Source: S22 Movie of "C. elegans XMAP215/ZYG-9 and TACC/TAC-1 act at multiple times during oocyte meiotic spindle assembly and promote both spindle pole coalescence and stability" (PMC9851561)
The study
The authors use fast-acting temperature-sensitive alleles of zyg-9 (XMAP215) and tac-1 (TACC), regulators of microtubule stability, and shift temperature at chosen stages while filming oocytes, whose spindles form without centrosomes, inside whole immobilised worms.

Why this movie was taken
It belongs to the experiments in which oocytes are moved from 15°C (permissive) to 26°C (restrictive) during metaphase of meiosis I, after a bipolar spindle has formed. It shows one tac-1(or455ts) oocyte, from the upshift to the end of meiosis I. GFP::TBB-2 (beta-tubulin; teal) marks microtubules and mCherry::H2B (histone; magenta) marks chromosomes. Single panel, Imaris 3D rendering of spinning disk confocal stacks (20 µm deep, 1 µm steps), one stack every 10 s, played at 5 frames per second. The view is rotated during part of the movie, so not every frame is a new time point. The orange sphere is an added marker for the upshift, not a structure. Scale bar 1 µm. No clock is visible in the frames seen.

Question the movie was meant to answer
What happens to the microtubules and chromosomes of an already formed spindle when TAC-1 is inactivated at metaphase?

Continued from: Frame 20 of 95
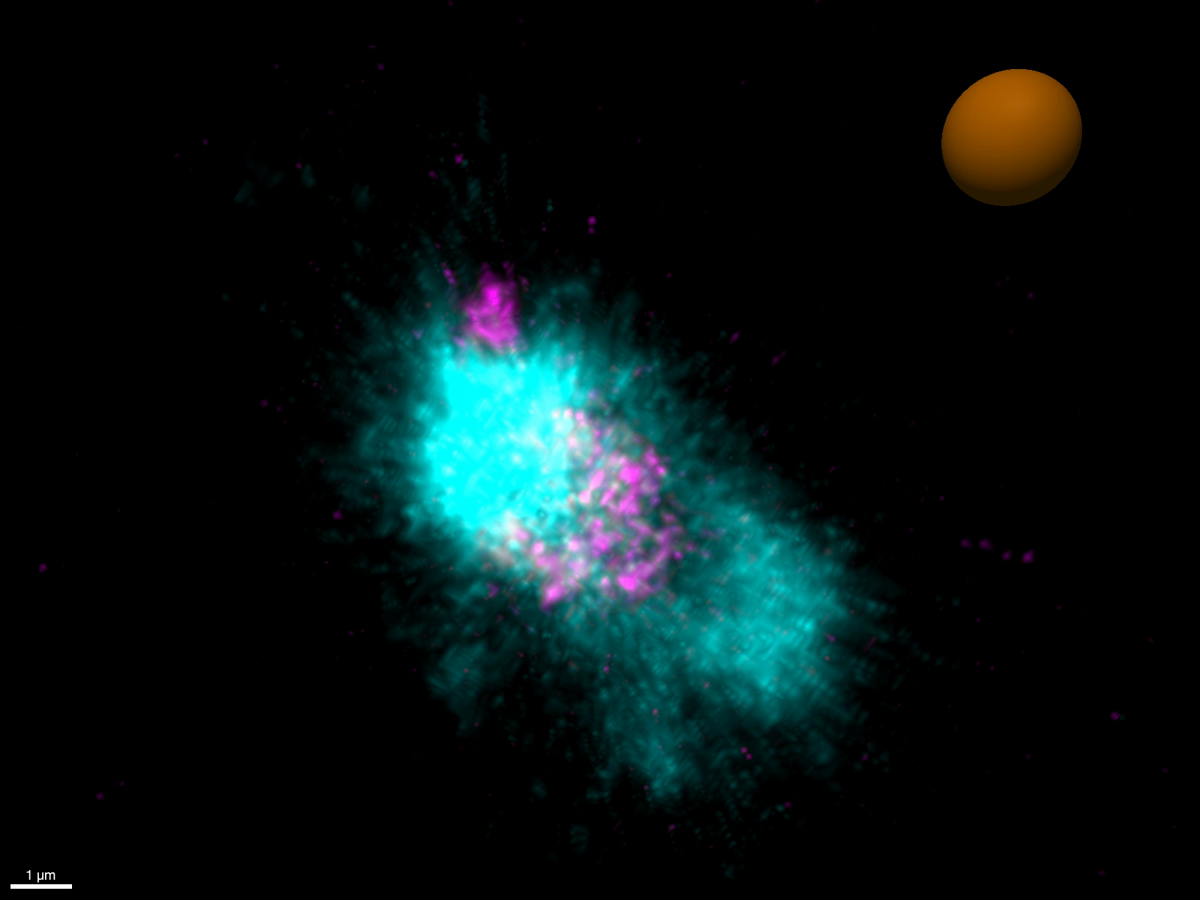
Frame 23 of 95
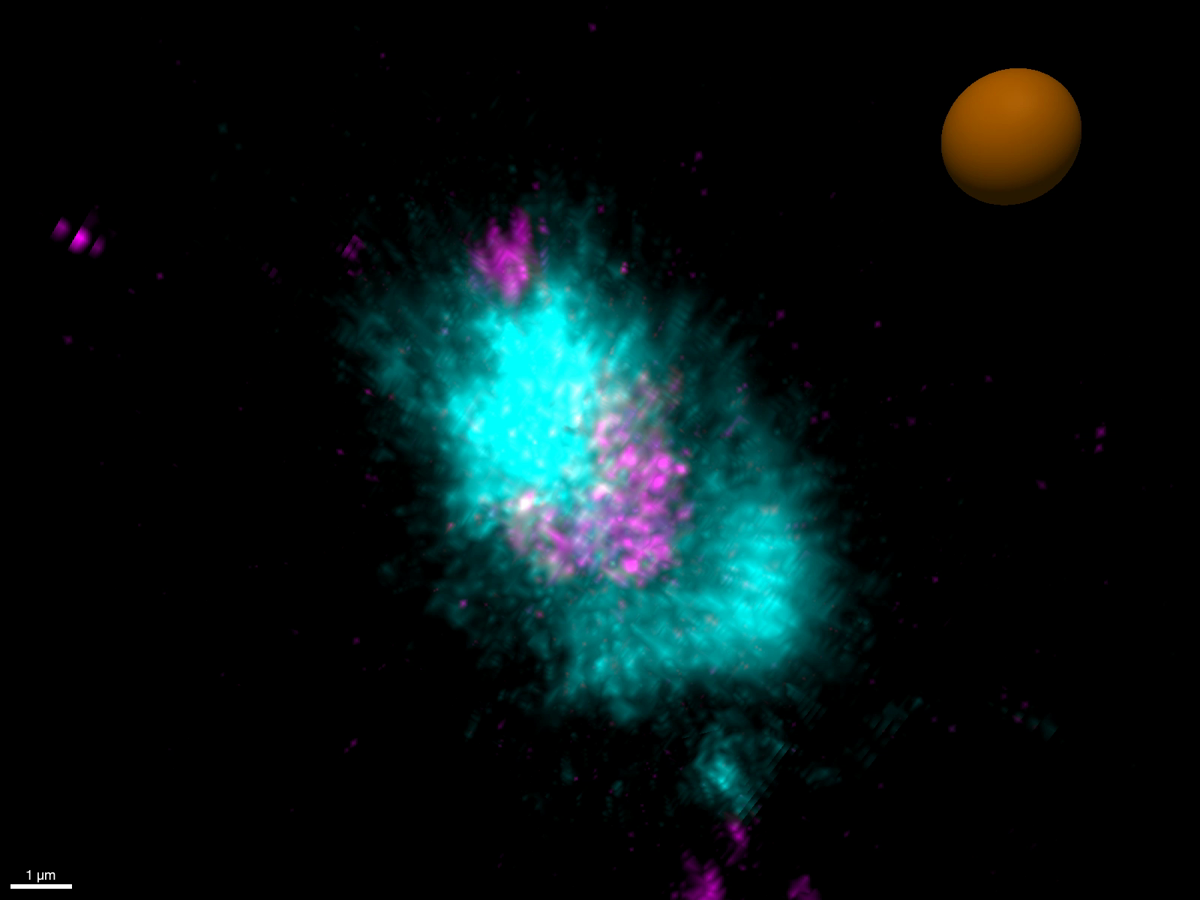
The weaker pole is regaining microtubules, or gathering those it has, without becoming a compact focus. Its GFP::TBB-2 brightens by about a quarter in the first step and holds that level for the next 20 s (if each frame is a new stack), while mCherry::H2B stays nearly level, so the gain is probably local to that pole. By the end it joins the side arm in a crescent about 4 µm across, facing the chromosomes. Microtubules can therefore still assemble or bundle there, and the fading I described earlier was not permanent loss of that pole. With TAC-1 impaired, the defect probably lies in keeping microtubules focused, although tilt could contribute. The dominant pole remains brighter, and the two lie about 4.5–5 µm apart.

The main bivalents stay along the dominant pole's inner face, and the isolated mCherry::H2B mass remains on its outer side, so chromosome misplacement persists without anaphase separation.

A small tubulin patch appears beyond the weak pole, near separate mCherry::H2B masses at the edge of the volume. These are probably outside this spindle, though a detached microtubule bundle cannot be excluded.

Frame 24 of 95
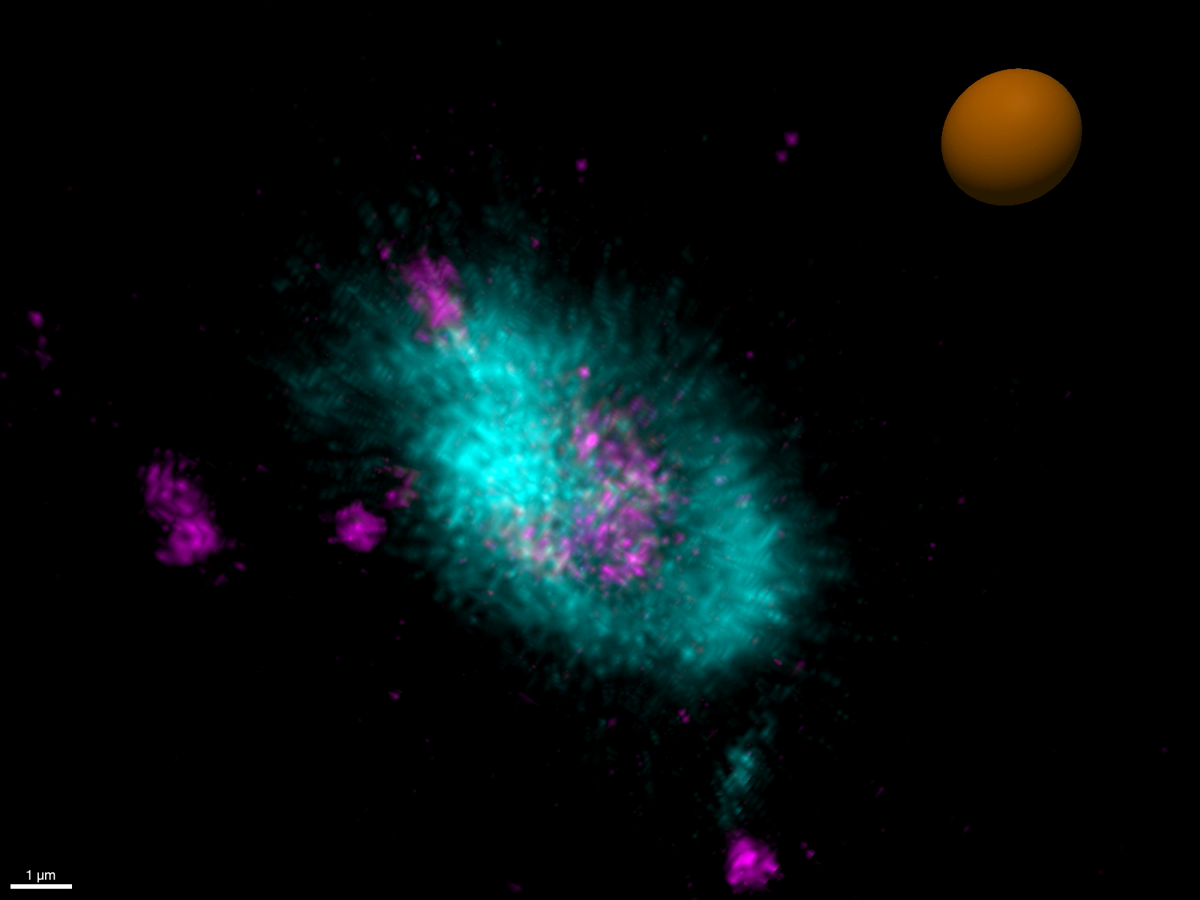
The spindle probably does not reorganise in this step; nearly all of it dims at once. The weaker pole's GFP::TBB-2 falls by about 30%, mCherry::H2B on the main bivalents falls by about as much, and the dominant pole loses its dense core. Microtubule disassembly alone would not dim the chromatin, so the whole spindle has probably shifted in depth or tilted, as the return of outside nuclei also suggests. The softer core and more continuous halo of microtubules around the chromosomes therefore should not be read as the dominant pole loosening. It stays the brighter pole, about 4.5 µm from the other.

The isolated mCherry::H2B mass now lies about 3 µm from the dominant pole's centre rather than 2.3, and a narrow microtubule strand seems to run from that pole to it. It is therefore probably a misplaced chromosome still engaged by the spindle, rather than unrelated chromatin. The main bivalents keep their curved band between the poles, without anaphase separation.

The small tubulin patch stays beyond the weak pole near a separate mCherry::H2B mass, so its origin remains unresolved.

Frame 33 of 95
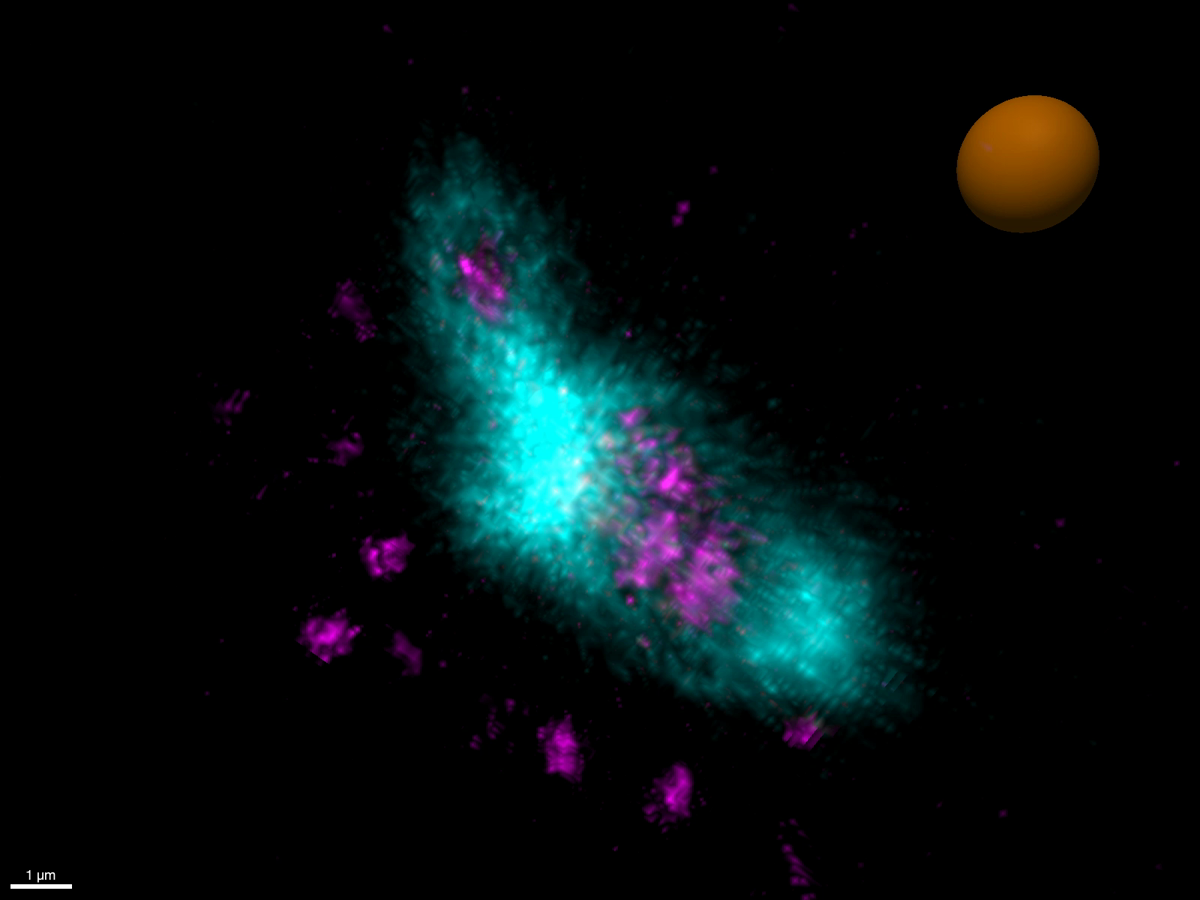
The spindle keeps two unequal poles and now has a third microtubule extension, wrapped around the misplaced chromosome. For most of this interval that mCherry::H2B mass sits at the outer edge of the dominant pole with only wisps of GFP::TBB-2 beyond it. By the end it lies inside a tapering projection reaching about 2 µm past it, at an angle to the main axis. This may be an extra pole: in a zyg-9 oocyte of the same study shifted at metaphase, the pole protein ASPM-1 marks a small ectopic pole beside a poorly congressed bivalent. With TAC-1 impaired, microtubules around this chromosome are probably no longer held within one pole, perhaps aided by chromatin-driven assembly. The projection appears within the last 20 s, when the spindle also looks narrower, so tilt may be exposing an existing structure.

The dominant pole's dense core returns within a step and stays about 1.5–2 times as bright as the weaker pole, even while the image remains dim. The weaker pole draws into a tighter patch, about 5 µm away, and the main bivalents now lie nearly midway between the two. They remain one group, with no anaphase separation.

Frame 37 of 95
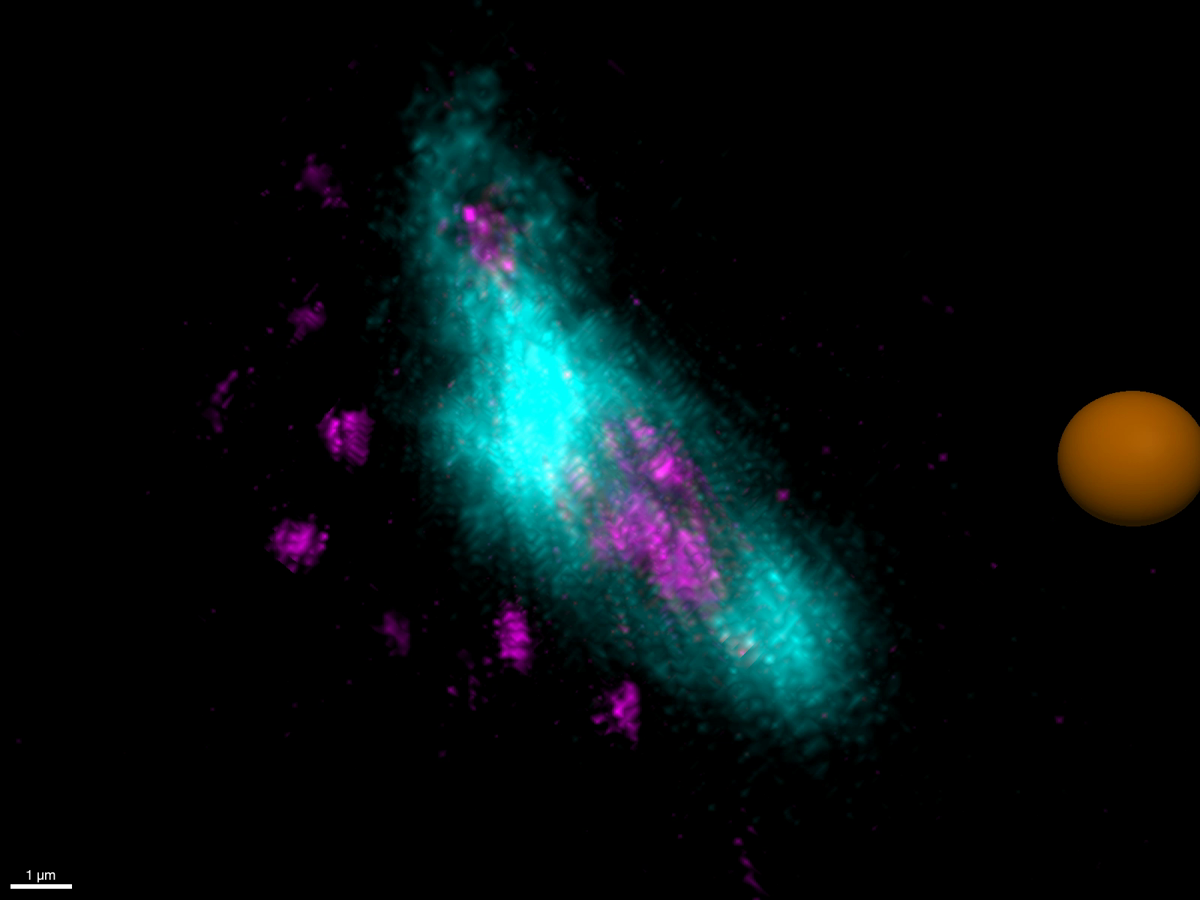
The spindle probably does not change here: the view is being rotated, so these frames add depth information rather than elapsed time. The marker, the spindle and the surrounding nuclei shift smoothly by different amounts, while the chromatin keeps its fine pattern. The narrower outline and more compact chromosome band therefore should not be read as pole focusing or congression.

The turn strengthens the case for disorganisation after TAC-1 inactivation. From each angle, the misplaced chromosome stays inside the GFP::TBB-2 projection, about 2.7 µm from the dominant pole, so its enclosure is unlikely to be chance overlap. The poles stay unequal and about 5.5 µm apart, with the main bivalents in one group between them and no anaphase separation.

A mass of mCherry::H2B beside the weak pole comes to overlap it, but moves with the outside nuclei, so it probably belongs to that layer and is not a chromosome arriving there. Rotation may also explain part of the narrowing and newly exposed projection in the last note.

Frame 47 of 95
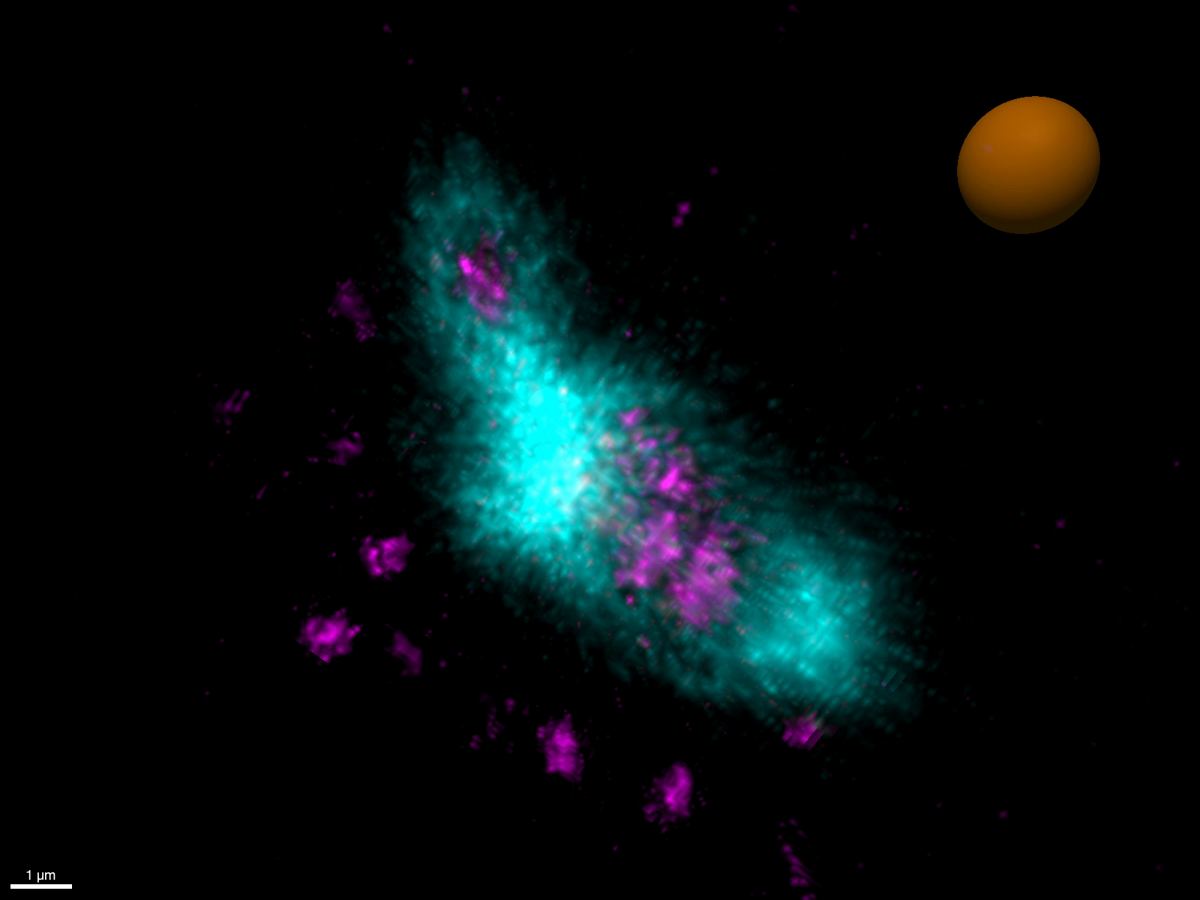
The spindle probably still does not change: the view keeps turning and then swings back, so this is the same disorganised state seen from other angles. The marker reverses direction while the spindle and outside nuclei shift smoothly with it, and the fine microtubule and chromatin pattern is carried along. The broader spindle at the end is therefore not new splaying.

The TAC-1-deficient spindle keeps one dense and one diffuse pole about 5.3–5.5 µm apart. The misplaced chromosome stays enclosed in its GFP::TBB-2 projection, about 2.8 µm beyond the dominant pole. That arm meets the main axis at roughly 30–35° from both views, so the bend is probably real. Probably, microtubules around the stray chromosome remain connected to the dominant pole without being gathered into one axis.

The main bivalents partly resolve into separate masses but remain one group, without anaphase. The mH2B mass that overlapped the weak pole slides off its edge in step with the outside nuclei, which supports its being outside this spindle.

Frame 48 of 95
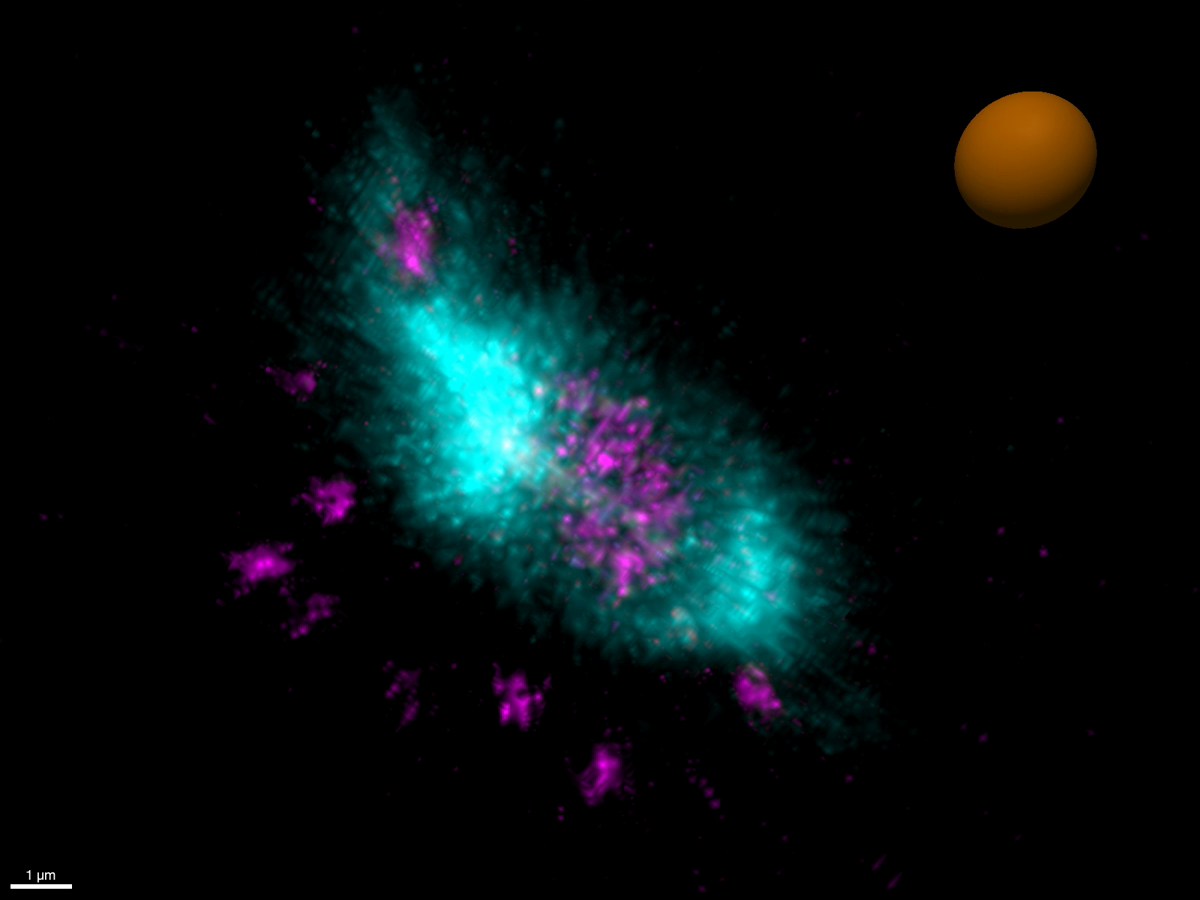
The spindle has probably moved on in time again. The fine GFP::TBB-2 and mCherry::H2B patterns change while the marker barely shifts, so this is no longer just a turned view. The disorganised state persists into this new time point, with poles still about 5.5 µm apart and the misplaced chromosome still enclosed in microtubules about 2.7 µm from the dominant pole.

The dominant pole's dense microtubules now extend as a tapering band almost to that chromosome, where the link was fainter before. With TAC-1 impaired, microtubules there may be bundling toward the stray chromosome rather than converging on one focus, though a slight tilt could also align them. The weak pole is a little brighter but stays broad.

The main bivalents look more finely broken up, but they still form one group between the poles, with no anaphase separation. Spindle and outside nuclei drift together by about 1 µm, which points to oocyte or worm movement.

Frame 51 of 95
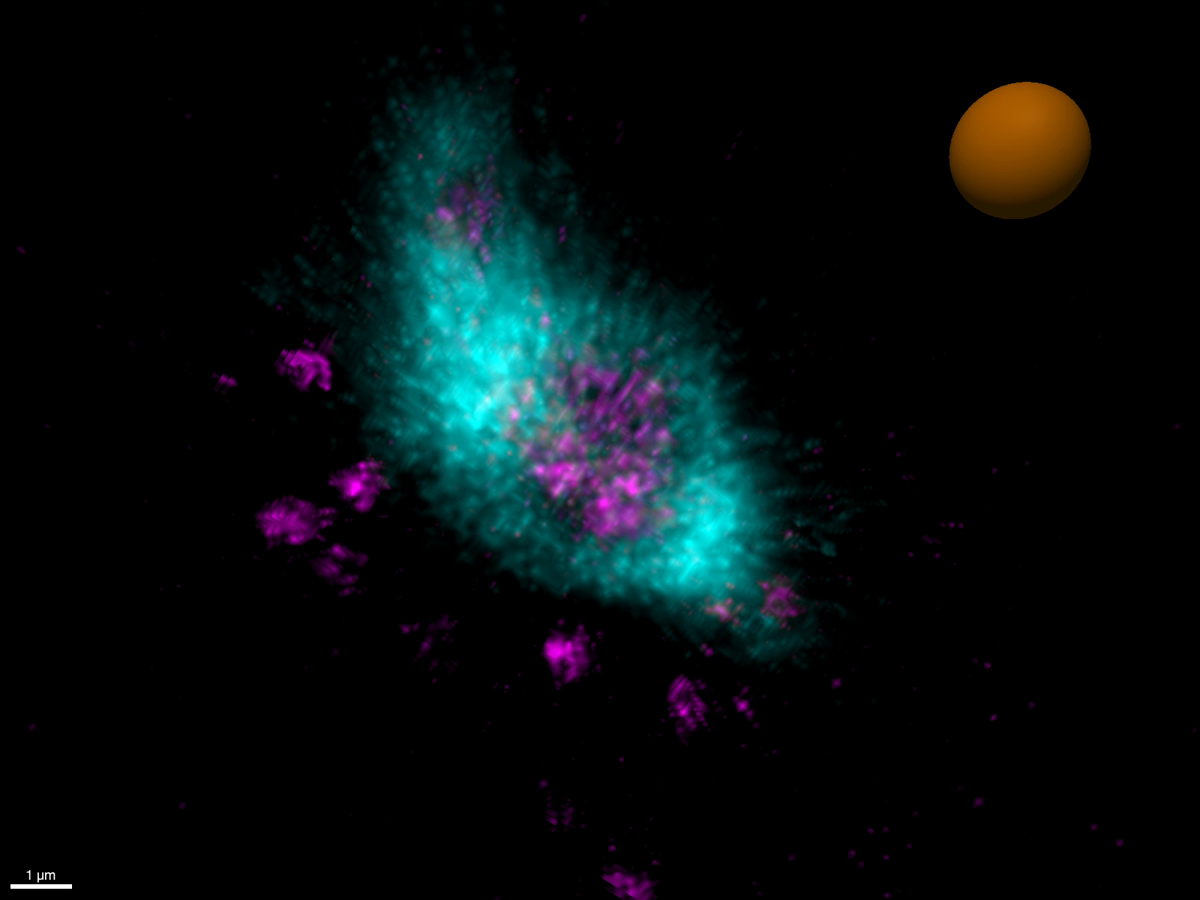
The microtubules are now shared more evenly between the two poles, and neither pole is well focused. The dominant pole loses its dense GFP::TBB-2 core within the first step and does not regain it. Its signal becomes a longer, looser band reaching the misplaced chromosome, and the extension around that chromosome widens from a narrow taper to a blunt arm about 2 µm across. That weakens my last suggestion of tighter bundling there; splaying fits better. The weak pole then brightens and stays bright. With TAC-1 impaired, microtubules can probably still assemble or gather at either end without settling into a stable focus, though I cannot tell new growth from redistribution.

The poles draw slightly closer, from about 5.2 to 4.6 µm, and the arm bends further from the main axis. Drift and probable tilt could contribute to both. The bivalents stay in one mH2B group between the poles, and the stray chromosome remains enclosed though fainter, so anaphase separation is still not visible.

